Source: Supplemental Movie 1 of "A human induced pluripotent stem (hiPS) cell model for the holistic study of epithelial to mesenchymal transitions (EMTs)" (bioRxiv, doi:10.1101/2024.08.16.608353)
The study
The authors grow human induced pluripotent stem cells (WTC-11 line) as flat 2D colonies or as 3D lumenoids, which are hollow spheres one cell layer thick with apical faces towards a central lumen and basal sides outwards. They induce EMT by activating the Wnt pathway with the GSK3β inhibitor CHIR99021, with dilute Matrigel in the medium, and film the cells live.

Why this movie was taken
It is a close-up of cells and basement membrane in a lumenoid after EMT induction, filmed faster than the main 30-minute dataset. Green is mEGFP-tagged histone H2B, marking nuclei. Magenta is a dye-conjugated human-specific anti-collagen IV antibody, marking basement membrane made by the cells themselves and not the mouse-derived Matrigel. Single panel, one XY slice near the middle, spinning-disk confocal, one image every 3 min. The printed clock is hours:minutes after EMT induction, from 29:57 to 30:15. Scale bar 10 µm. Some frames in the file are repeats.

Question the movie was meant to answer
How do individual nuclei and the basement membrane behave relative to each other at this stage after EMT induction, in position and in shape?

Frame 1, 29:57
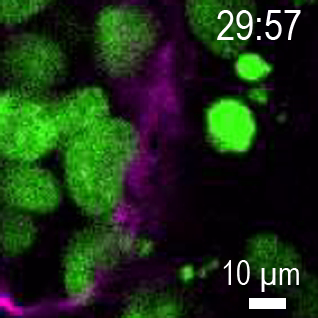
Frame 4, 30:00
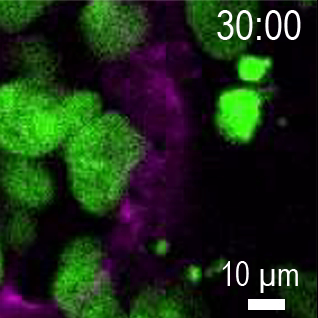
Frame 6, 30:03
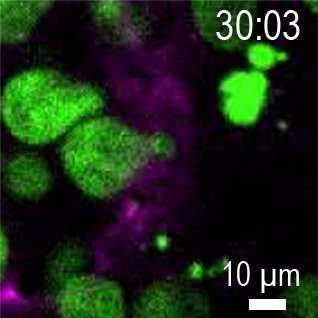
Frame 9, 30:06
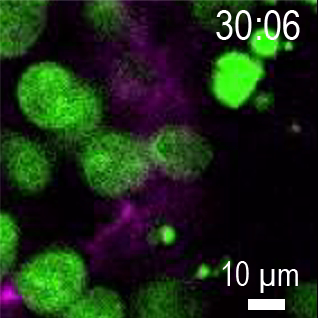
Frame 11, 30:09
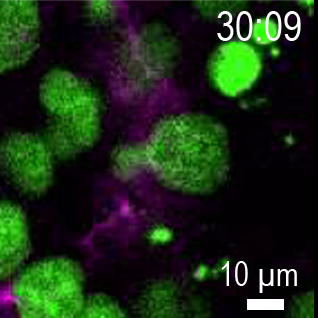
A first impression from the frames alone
The nucleus enters at a small gap already present in the basement membrane, and the waist stays pinned there. Seen: a small collagen-poor spot sits in the band at 29:57 and 30:00. At 30:03 the nuclear bulb occupies that position, and at 30:06 and 30:09 the waist lies within the band. Inference: the cell threads its nucleus through a pre-made or weakly cross-linked pore and stretches it, without tearing a broad hole. The spot could instead mark an unlabelled leading protrusion already through the sheet before the nucleus follows. That would put membrane opening and nuclear passage at separate times.

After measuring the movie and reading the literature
A membrane hole appears before the nucleus squeezes through
In 2 of 2 clearly followed narrow escapes from hollow balls of human stem cells, a small dark hole was visible in one imaged slice of the surrounding collagen IV sheet 3 to 6 minutes before the nucleus entered it.

What cannot be tested comes first. These are single slices with H2B and collagen IV only, so a filling protrusion, the depth of the hole and the force or enzyme behind it are all untested. A rate across exits needs the open 3D data.

Cells leaving an iPS lumenoid must cross a collagen IV shell. The first reader saw a collagen-poor spot ahead of one nucleus and proposed that the nucleus enters a hole already there.

The spot is real. At 29:57 and 30:00 its collagen signal is a quarter of its surroundings, below the 1st percentile of random band positions, with no H2B in it. The authors' grey collagen row in Fig. 4C shows it too. At 30:03 the nuclear bulb occupies it, and after exit it is still dark.

The 'pinned waist' holds only loosely. In projection the hole sits 8 to 19 px outward of the waist and the offset grows; an oblique passage could give this.

The order repeats in Movie 3: unremarkable at 29:48, a dark H2B-free hole at 29:51 and 29:54, filled by the nucleus from 29:57. A later exit there is ambiguous, and Movie 2 has a wide gap and is no test. So 2 of 2 clear narrow exits show the opening before the nucleus. Both were chosen by the authors as examples.

Whether the hole is old or fresh is less clear. Movie 3 (1 of 1 exit filmed from the start) favours fresh. The neighbouring sheet changed no more in that step than in others, which speaks weakly against a focus jump. In Movie 1 the film starts after the hole, and a second hole beside it goes unused, which fits an old pore just as well. Closed dark spots also turn up elsewhere in the automatic search, some beside nuclei or debris, so I could not compute a chance rate.

The source paper reports the narrow hole and the squeezing, and its figure shows the hole ahead of the nucleus, but the passages read do not remark on the order. The nearest paper, PMC10605924, already has holes and protrusions preceding the squeezed nucleus in cancer spheroids. What is left is a non-cancer case with an interval of minutes: modest interest.

For any sizes, note that the movie's scale bar disagrees about two-fold with Fig. 4C; the figure's bar gives a nucleus near 11 um and a hole of about 1.5-2 um.

Next test: trace every exit back through the 3-min z-stacks, counting prior holes and unused holes, then add a membrane reporter.

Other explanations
1. Old pore or weak spot used by chance or choice (the first reader's main inference). For: Movie 1 hole is there from the first image; an unused hole persists beside it; the paper shows holes accumulating by 36 h and cells reusing holes. Against: in Movie 3 the spot appears between two images. About 0.35; Movie 1 alone cannot separate it from the protrusion reading.
2. The nucleus itself starts the hole. Against: hole precedes H2B in 2 of 2. About 0.05. Whether the nucleus widens it is untested; waist width (20-38 px by threshold) exceeds the dark core.
3. Artefact of bleed, compression or noise. Against: Fig. 4C grey row for Movie 1, persistence, null. Movie 3 has no grey row in print. Below 0.05.
4. Hole at another depth, lined up by projection, or moved into the plane. Against: the bulge appears exactly there. For: the waist-hole offset grows, and the sheet is oblique. About 0.05-0.1.
'Weakly cross-linked' sheet: no measurement bears on it.

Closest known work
Nearest: PMC10605924 (opened, passages). Cancer spheroids inside a collagen IV basement membrane send 2-4 um wide protrusions through small perforations before the nucleus, which then elongates and squeezes through. Same: order of hole, then nucleus. Differs: cancer cells, collagen I outside, protrusions seen directly. What is left as new: the same order in non-cancer human iPS cells during EMT, with the interval (3-6 min) and, in one exit, the hole's first appearance.
PMC9498339 (opened, passages): perforations numerous at 8 h before invasion, growing until nuclei fit by 18 h; fixed time points.
PMC8394122 (opened, passages): actin microspikes enter and widen collagen IV pores in breast acini; no nuclear passage in what I read.
PMC6175826 (abstract only): protease-independent migration in plastic hydrogels.
Searches for an iPS case found none.

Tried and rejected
Waist pinned exactly at the hole: rejected as stated. Hole widened by the nucleus: not claimed, since the unused hole varies in the same range. Neck value x = 168 at 30:03: end of search range, discarded for the profile plateau near 155. Third exit in Movie 3 as clean support: rejected as ambiguous. Counting unused holes automatically to get a chance rate: failed, because the detector also marks gaps beside nuclei and debris. Leukocyte and gastrulation searches gave no closer match.

